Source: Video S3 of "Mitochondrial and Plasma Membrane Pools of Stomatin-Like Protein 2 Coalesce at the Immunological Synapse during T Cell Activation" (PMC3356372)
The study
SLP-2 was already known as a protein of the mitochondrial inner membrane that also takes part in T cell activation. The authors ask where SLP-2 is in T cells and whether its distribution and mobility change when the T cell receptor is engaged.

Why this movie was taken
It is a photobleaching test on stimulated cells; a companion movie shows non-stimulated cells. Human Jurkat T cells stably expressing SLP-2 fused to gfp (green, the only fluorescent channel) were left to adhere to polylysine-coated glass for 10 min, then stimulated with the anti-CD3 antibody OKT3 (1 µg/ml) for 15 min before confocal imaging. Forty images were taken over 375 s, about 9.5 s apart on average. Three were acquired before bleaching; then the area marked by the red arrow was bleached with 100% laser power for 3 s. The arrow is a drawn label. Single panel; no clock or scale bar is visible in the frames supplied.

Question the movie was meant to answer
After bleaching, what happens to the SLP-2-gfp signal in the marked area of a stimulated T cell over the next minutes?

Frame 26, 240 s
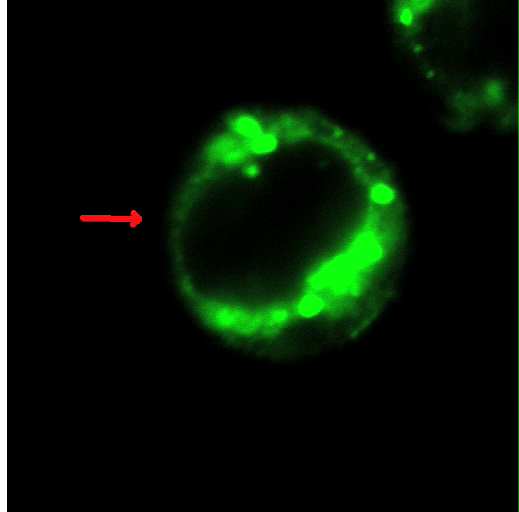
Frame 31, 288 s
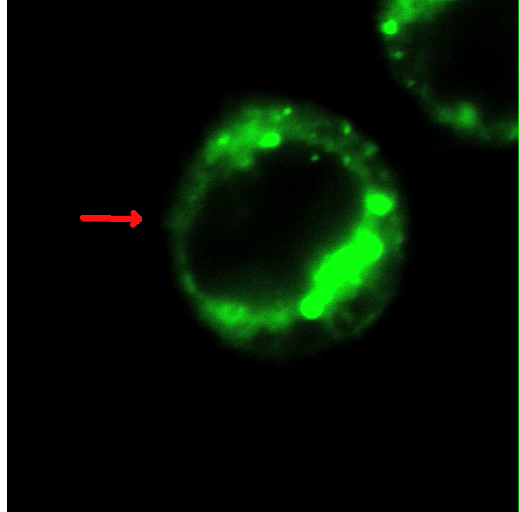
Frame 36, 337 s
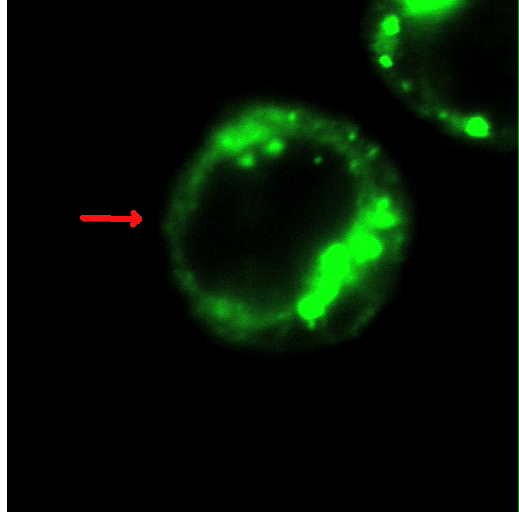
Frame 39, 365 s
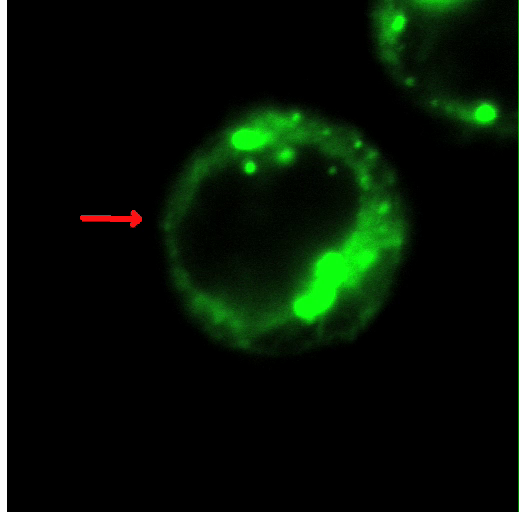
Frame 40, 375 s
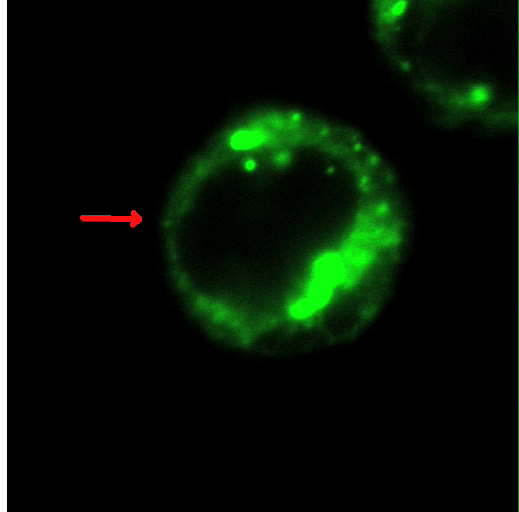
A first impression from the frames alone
Thin SLP-2-bearing strands come to outline a dark pocket. Frames: from about 279 s fine strands ring a dark space near the edge where the straight thread had been, and the pocket is still outlined at 375 s. Inference: the old thread may become its outer wall, so membrane may have closed around a vacuole or an infolding. Established knowledge: anti-CD3 antibody drives receptor internalisation, so endocytic or macropinocytic structures are possible, but nothing here reports it. Thin mitochondria surrounding a vesicle, or tilt revealing an existing pocket, are also possible.

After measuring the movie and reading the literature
Glowing strands ring a dark patch, probably mitochondria
In one stimulated T cell, fine glowing strands come to outline a small dark patch near the cell edge; the patch is real, but it is most likely ordinary cytoplasm seen between shifting mitochondria, and nothing in the movie shows that it is a vacuole.

First, what could not be tested. The movie has one colour and one plane, so neither the nature of the strands nor the content of the dark patch can be checked. It is one event in one stimulated cell.

The picture itself is sound. Between the bright perinuclear mass and the edge opposite the bleach, a dark patch comes to be outlined by fine strands. A closed basin is found there in 13 of 13 frames 28-40 with a fine detector and in 10 of 13 with a stricter one. A clean noise null gave 0 of 260; an earlier, less clean null gave 7 of 200. The patch clears gradually, from 92 grey levels at frame 20 to 52 at frame 26 and 18 at frame 40, with a return to 34.5 at frame 34; part of this is general dimming of the cell. A ridge at the straight thread's position persists while the pocket forms, which agrees with the first reader's idea that the thread becomes the outer wall. In frames 30-32 a curved strand divides the pocket; a single oval is clear only from frame 35.

A closed vacuole or infolding is not shown. The interior is as bright as a neighbouring SLP-2-poor zone. It is darker than nuclear haze at the same distance from the mass, which leaves room for a vesicle. No opening at the edge was seen. Smaller gaps lie along the same rim earlier.

The control is weaker than it first looked. Outlined gaps are visible in the unstimulated cell and are detected in 11 of its 40 frames, but none appears and lasts as this one does. With one cell on each side, neither a link to stimulation nor its absence can be claimed.

My best explanation is a gap in a moving mitochondrial net (about 0.75). In this cell line SLP-2-gfp overlaps mitochondrial markers. Between frames 28 and 40 three of four quadrants turn by 5 to 12.5 degrees, while the control hardly turns, so some of the change is displacement. Against this, the turn is not established in the pocket's own quadrant, it is in-plane, and the cell's area is steady, so a depth change is only inferred. A vesicle surrounded by mitochondria keeps about 0.17, a macropinosome walled by surface SLP-2 about 0.04.

The source paper plots only the bleached spot (Figure 4D) and does not mention the pocket. The nearest paper opened describes mitochondrial reorganisation in stimulated T cells. What remains new is one unreported example of a probably ordinary arrangement.

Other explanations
1. A non-SLP-2 body (endosome, lipid droplet, other vesicle) with thin mitochondria around it: 0.17. For: smooth oval in 6 of 6 frames 35-40; darker than nuclear haze at equal distance (about 20 against 27-42). Against: no darker than the neighbouring dim zone; divided by a strand in frames 30-32. GFP on mitochondria cannot tell cytosol from a lumen.
2. Macropinosome or infolding walled by plasma-membrane SLP-2 after anti-CD3: 0.04. For: a small surface pool exists and macropinosomes reach this size. Against: no dent or opening at the edge was seen by eye; the wall follows an existing internal thread. Untested: dextran, CD3. Brightness above the outside level does not count, since haze could fill a lumen.
3. Ring or cup-shaped single mitochondrion: 0.02. Against: outline assembled from several strands, opposite the bleach.
4. Pure tilt of a fixed pocket, without remodelling: included in the best explanation, not separable without z. For: turning in three quadrants. Against: steady area and the separately moving strand.
5. Noise, compression or saturation alone: about 0.02. The clean null gave 0 of 260; saturation concerns the mass, not the pocket.

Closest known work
Nearest: PMC10374013 (opened in part): the mitochondrial network of Jurkat and CD4 T cells reorganises with microtubules after TCR stimulation. Same: kind of cell and mitochondrial rearrangement. Different: no outlined pocket in the passages read. What is left as new is only one live example of strands outlining a gap.
PMC3356372 (opened; source): SLP-2-gfp mainly mitochondrial; pocket not described.
PMC6912536 (opened in part): GRAF1-lined tubular invaginations in activated Jurkat cells; same cell line and OKT3, but tubules, another protein, no SLP-2.
PMC8427877 (opened in part): review; macropinosomes 0.2-5 µm, soluble anti-CD3 favouring clathrin uptake; size plausibility only.
PMC5762872 (opened in part): uncoupled mitochondria look like rings holding cytoplasm, lumens up to micrometres; similar look, but single mitochondria under CCCP.
PMC5913236 (not opened, abstract only): TCR uptake into a mobile endocytic network; no SLP-2.

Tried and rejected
First noise null: not clean, 7 of 200 runs positive in pocket frames; replaced. Claim that the control has gaps from its first frame by detector: true with the first detector, but not with the matched stricter one, which finds none in frames 1-3, so it depends on the threshold and was narrowed. Claim that all quadrants turn: summed small steps gave +3 to +11 degrees, but direct comparison does not establish it for the pocket's quadrant. Ray casting for wall closure: only 15-17 of 24 rays closed in frames 31-40, because inward rays hit the saturated mass and found no peak. Frame-to-frame correlation dips mildly at frames 25-27 (0.91, 0.89) and does not separate tilt from remodelling. Whole-cell brightness falls from about 40 to 32 between frames 18 and 40, so part of the fall in the pocket minimum is general dimming; wall-to-pocket ratios were used.

